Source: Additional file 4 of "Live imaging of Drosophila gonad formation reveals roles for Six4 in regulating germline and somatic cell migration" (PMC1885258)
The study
The authors use time-lapse fluorescence microscopy of living Drosophila embryos, wild type and mutant, to follow the cell types that build the embryonic gonad: primordial germ cells, somatic gonadal precursors (SGPs, specified in parasegments 10-12) and male-specific SGPs (msSGPs, specified in parasegment 13, ventral to the SGPs). They also test what the transcription factor Six4 does in this process.

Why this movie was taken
It is part of the wild-type description. Earlier work on fixed embryos reported that msSGPs are specified in both sexes but have different fates in males and females. This is a wild-type female carrying a Six4-nls-eGFP transgene: an enhancer from the third intron of Six4 drives nuclear eGFP (shown in grey) in SGPs and msSGPs. Germ cells carry no label. Single panel, one z section per time point, wide-field deconvolution microscopy, 40x objective, one image every 2 min, 94 frames (about 3 h). No clock, scale bar or labels; exact stage and orientation are not stated for this file.

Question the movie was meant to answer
How do the labelled somatic cells in and around the forming gonad of a living female embryo behave over time?

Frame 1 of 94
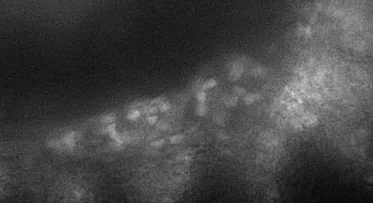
The embryonic gonad is built from mesoderm and germ line together. SGPs arise as separate bilateral clusters in parasegments 10-12, meet germ cells that have migrated out of the gut, merge into one band, then compact into a round gonad while extending processes around the germ cells. The msSGPs arise in parasegment 13, posterior and ventral to the SGPs. In fixed embryos they move toward the gonad in both sexes, but only in males do they join its posterior; in females they die (PMC2148063). This movie can show whether living female cells stay apart, move, or disappear.

Here the Six4 enhancer is already active, so the somatic cells are specified, but they have not compacted: GFP-positive nuclei lie in several loose groups strung along the mesoderm, with gaps between them. Some nuclei are elongated and arranged in short chains or arcs around unlabelled spaces, probably where germ cells sit, although these cannot be seen directly. This suggests a stage before or during SGP coalescence. Orientation is not stated, but the layout matches the study's male movie, in which the hazy tissue lies beyond the posterior end of the SGP row and the msSGPs emerge from it. The small group at the far end from the haze is therefore probably anterior SGPs, and a bright granular patch at the near edge of the haze is the better msSGP candidate. The haze itself is probably out-of-focus tissue, with some yolk or gut autofluorescence.

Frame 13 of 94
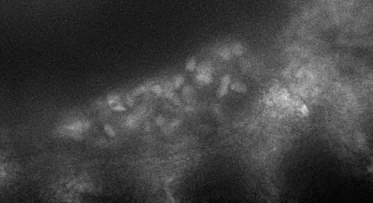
The SGP groups are joining into one band. The two larger groups, separated by a clear gap 24 minutes ago, are now linked by a nearly continuous row of GFP-positive nuclei along the outer edge of the mesoderm. Most of the gap closes in the first 12 minutes or so, then the row persists while its nuclei shift and crowd together. Over the same early period, the chain of nuclei bordering the gap draws up into a compact knot, suggesting that these cells change neighbours rather than being carried along passively. In other work, SGP clusters fuse through cell movement and adhesion, which probably applies here, though in a single z section some nuclei may simply have come into focus.

The labelled domain has shortened only modestly, by about a tenth, so this is merging more than compaction into a round gonad. The small, probably anterior group at the far end remains distinct. At the presumed posterior end, the granular patch in the haze, the likelier msSGP site, stands out more clearly, and a small, very bright compact body has sharpened beside it within about 5 minutes and is edging toward it. That body could be a condensed nucleus, an engulfed remnant or autofluorescent debris.

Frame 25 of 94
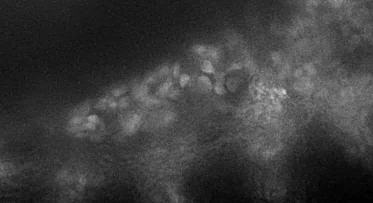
The SGPs are now arranging themselves around individual round cells, as expected when somatic cells begin to enclose the germ line. At the end of the band nearest the haze, loosely spaced nuclei form an arc around an unlabelled space by about 8 minutes. A second round, unlabelled body then becomes sharp beside it, with GFP-positive nuclei along one flank. Both are larger than an SGP nucleus, so they are probably germ cells, although a blood cell or a change of focal plane cannot be excluded. The first arc is no longer clear at the end, so that contact may have shifted or left the section.

Along the outer edge, the SGP row briefly becomes thin, then thickens, with nuclei ringing a small dark space midway. The anterior group now lies closer to the row, and its nuclei look intact. At the posterior end, the compact bright body moves about two to three nuclear widths in 24 minutes and closes on the granular patch, the probable msSGP site. The patch shifts the same way, as does the end of the gonad, so tissue movement explains part of this; the body's gain on the patch is its own. It neither splits nor fades, so it gives no direct sign of ongoing death.

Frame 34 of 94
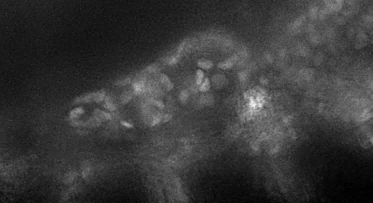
The SGPs nearest the haze are closing around a round, unlabelled cell. That cell was flanked on one side 18 minutes ago and blurs out for much of the interval. In the last few minutes, a similar round body lies in a pocket with GFP-positive nuclei along one side and over the top, and fainter ones opposite. Several nuclei are now elongated along its border, which fits somatic cells spreading over a germ cell, although it may not be the same cell as before. In live gonads with labelled SGP actin, thin, dynamic protrusions join into a meshwork around germ cells (PMC3530444), which a nuclear reporter cannot show.

At the anterior end, the compact group opens into a ring around a dark space late in the interval, perhaps around another germ cell, as SGPs would do. One small, bright, flattened nucleus appears beside it. It could be condensing or simply edge-on, so I would not call it apoptosis. At the posterior end, the compact bright body merges with the granular patch within about 10 minutes, and the patch rounds up into a discrete clump just outside the gonad, probably the msSGP group emerging from the haze. The band has shortened only by about a twentieth: enclosure is proceeding ahead of obvious compaction.

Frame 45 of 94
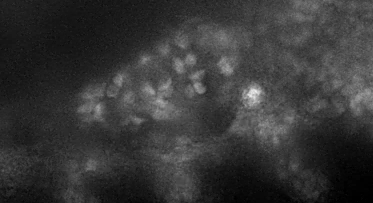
The SGPs are still exchanging neighbours within the gonad, so their wrapping of germ cells looks dynamic rather than settled. Near the posterior end, the round cell pocketed at the start loses its border of nuclei within about 8 minutes; my earlier "closing around" was too strong. Its former flanking nuclei separate, and others outline a dark space nearer the outer edge before drawing together as that space fades. In the middle of the band, around 12-18 minutes in, thin curved GFP-positive nuclei hug a large round body, the clearest sign yet of SGPs flattened against a probable germ cell. This outline is lost by the end, through movement or a change of focal plane.

The small flattened nucleus stays intact along the gonad margin for nearly the whole interval, which argues against it being an apoptotic fragment. The band shortens by a little under a tenth. Outside the posterior end, the granular bright clump becomes smaller and more compact and separates from the haze behind it. Its position matches the msSGP cluster in the study's male movie, so it is probably the female msSGPs, in focus or partly condensed; a macrophage holding labelled debris is the main alternative.

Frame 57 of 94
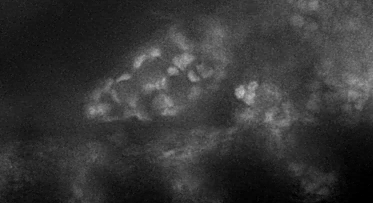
The SGPs now form a mesh around several probable germ cells, so the gonad is becoming an ensheathed tissue rather than a band of loose groups. In the posterior half, GFP-positive nuclei gather around an unlabelled space within 4 minutes. A pocket in about that place remains outlined for the next 20 minutes, even as its bordering nuclei turn, flatten and shift. This enclosure lasts longer than the earlier ones, tempering my emphasis on unsettled wrapping. By the end, similar spaces lie along the band, and elongated nuclei line its outer edge, as if SGPs were being squeezed between germ cells and the gonad surface. The band is slightly shorter, and its outline is sharper.

Outside the posterior end, the granular clump resolves into a tight cluster of about three small rounded lobes, probably the nuclei of the msSGP group. They could be living nuclei packed together or condensed GFP-positive remnants, perhaps inside a macrophage; the lobes alone do not decide. The cluster shifts only slightly toward the gonad and does not close the gap, because the gonad's end draws away at least as fast.

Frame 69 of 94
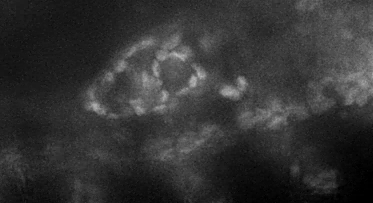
The SGPs are now ensheathing individual germ cells and compacting the gonad. In the posterior half, GFP-positive nuclei are bunched together at 8 minutes, form an arc over an unlabelled round space by 12, and nearly ring it by 16. The ring then persists, its nuclei flattened along a smooth border, the most complete enclosure so far. The space is two to three nuclei wide, so it probably holds one germ cell. At the anterior end, nuclei also line larger dark spaces, and the outer row becomes a continuous curved boundary. The gonad shortens by a little under a tenth, mainly from the ringed end, as expected if SGP adhesion and contraction draw the tissue together.

The lobed cluster outside resolves into two smooth bodies, each about the size of an SGP nucleus, which shift toward the gonad by about one and a half nuclear widths, now faster than the gonad's end retreats. This favours intact cells, probably msSGPs, over debris, and in fixed embryos msSGPs do move toward the gonad in both sexes (PMC2148063). Dying cells carried by a macrophage or pulled along by the compacting gonad remain possible.

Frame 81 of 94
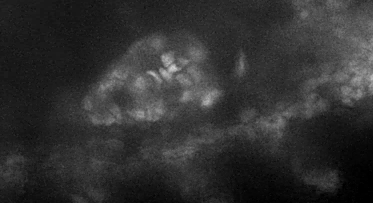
A labelled somatic cell that lay outside has now reached the gonad. The paired bodies beyond the posterior end stretch into a linked, dumbbell-like shape by about 8 minutes, then part by 16. One crosses the remaining gap as a smooth, elongated nucleus, meets the gonad around 20 minutes and ends up at its edge. The gonad's far end hardly moves, so this looks like directed migration or local pulling rather than general compaction, and it favours living cells over debris. The other body thins to a faint spindle that moves away from the first and stays outside, perhaps left behind, turned edge-on or leaving focus; I see no fragmentation. The male msSGPs take the same route to the same place, as a larger group. If these are msSGPs, at least one female cell contacts the gonad before any death, whereas fixed embryos suggested that only male msSGPs join (PMC2148063); contact here need not mean lasting incorporation, and a late SGP would look similar.

Inside, the ring breaks up within 4-8 minutes as its nuclei converge between neighbouring spaces. Some become blade-thin, probably squeezed between germ cells, so ensheathment is still being remodelled, and the ring was temporary, at least in this section.

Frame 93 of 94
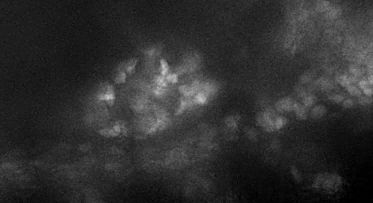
The cell left outside the gonad does not follow its partner in. Over about 8 minutes its spindle nucleus moves some two nuclear widths further along the gap, becoming brighter, shorter and more compact. At 10 minutes that compact nucleus is gone, and a dimmer, ragged fleck lies more than a nuclear width further off. By 12-14 minutes this is a faint granular patch about two nuclei across, which drifts away from the gonad and can be followed to the edge of the hazy tissue by about 18 minutes. If the fleck and patch are the same cell, condensation followed by break-up or removal by a macrophage fits the msSGP apoptosis reported in fixed females. The same sequence would arise if an intact nucleus moved out of focus and another structure came in, so death remains unproven. Its partner's arrival site becomes a crowd of intact GFP-positive nuclei, although individual cells cannot be followed there.

Inside, SGPs keep rearranging without further shortening the gonad. Blade-like nuclei near the centre stack side by side, then regroup into a branched cluster between larger unlabelled spaces, probably where several germ cells meet. Flattened nuclei separate along the outer edge, as expected for a thin somatic covering.

The tissue beside the gonad now resolves into rounded, nucleus-sized units, so part of the haze is cellular, perhaps gut or fat body.

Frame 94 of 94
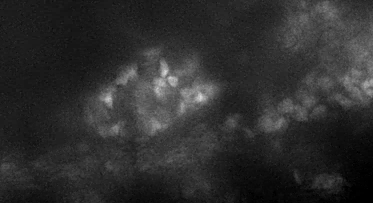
The gonad is essentially holding its form over these last two minutes, with SGPs making only small adjustments around the probable germ cells. Near the centre, the branched cluster resolves into a blade-like nucleus meeting a compact, rounded one and a paired group below. They are separate, smooth-edged SGP nuclei packed where several unlabelled spaces meet, which argues against fragmentation of a dying cell. Two nuclei along the outer edge now look like one continuous strip, but a slight tilt or focus shift could do this as easily as movement.

The spindle-shaped nucleus lost outside the gonad does not reappear. A faint rounded body remains in the gap, but it resembles the units of the neighbouring tissue and cannot be identified as that cell. The movie therefore ends with an ensheathed but still irregular gonad, one outside cell probably incorporated, and the other's fate open: msSGP death in this female is compatible with these frames, not demonstrated by them.

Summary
Drosophila SGPs arise as separate mesodermal clusters, meet germ cells, merge, wrap them and compact into a gonad. Here, GFP-positive nuclei begin in loose groups. By 24 minutes the larger groups have joined into a nearly continuous row, mostly within the first 12 minutes. From about 32 minutes the somatic cells gather around unlabelled round bodies, probably germ cells, but early pockets open again. By 112 minutes they form a mesh with flattened nuclei along its outer edge. A ring present by about 128 minutes breaks up after 140, so wrapping is still being remodelled. The labelled domain shortens by roughly 40% overall, most of it by 136 minutes and little after 160, leaving an ensheathed but irregular gonad. A granular patch beyond the probable posterior end, present from the start and joined by a small bright body by about 60 minutes, emerges from the haze and resolves into lobes by 112 minutes and then two bodies. One reaches the gonad edge by about 156 minutes. The other becomes a spindle, moves away, brightens and compacts until 168 minutes, and is then replaced by a dim, granular patch that drifts into the hazy tissue.

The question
Partly. The movie clearly shows labelled somatic cells merging, rearranging around probable germ cells and compacting (frames 1, 13, 57, 69 and 94). The outside cells are probably msSGPs: in the study's male movie, in what looks like the same orientation, the msSGPs emerge from the same place and join the same end. The reporter labels SGPs too, so this is not proof. Fixed embryos show msSGPs moving toward the gonad in both sexes but joining only in males (PMC2148063). Frames 57-81 agree that female cells approach, and add that one makes contact. Frames 81-90 show its partner retreating, condensing and perhaps breaking up. I saw no definite apoptosis: the last step could be death and engulfment or loss of focus, and the early granular and lobed stages could have included dying cells.

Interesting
First, two neighbouring outside bodies have opposite fates: they stretch into a linked shape, part, and one reaches the gonad while the other moves away and disperses or leaves focus (frames 69-90). They may be adhering cells pulled apart by migration, or a late division; I have low confidence in either. A membrane marker, a histone marker and z-stacks would distinguish them, and Sox100B staining with caspase and macrophage reporters would test identity, death and engulfment.

Second, enclosures form and dissolve within minutes to tens of minutes (frames 34-45 and 69-81). SGPs may exchange germ-cell partners before stable ensheathment. I am moderately confident that nuclei rearrange, but not that contacts are lost, since thin processes are invisible; SGP protrusions around germ cells are dynamic in other live work (PMC3530444). Labelling germ cells and SGP membranes, then reducing E-cadherin, would test this.

Third, some SGP nuclei become blade-thin or curved between probable germ cells (frames 45 and 81). This suggests mechanical squeezing, though edge-on viewing contributes; my confidence is moderate. Three-dimensional nuclear imaging in embryos with and without germ cells, plus myosin inhibition, would separate germ-cell crowding from SGP contractility.

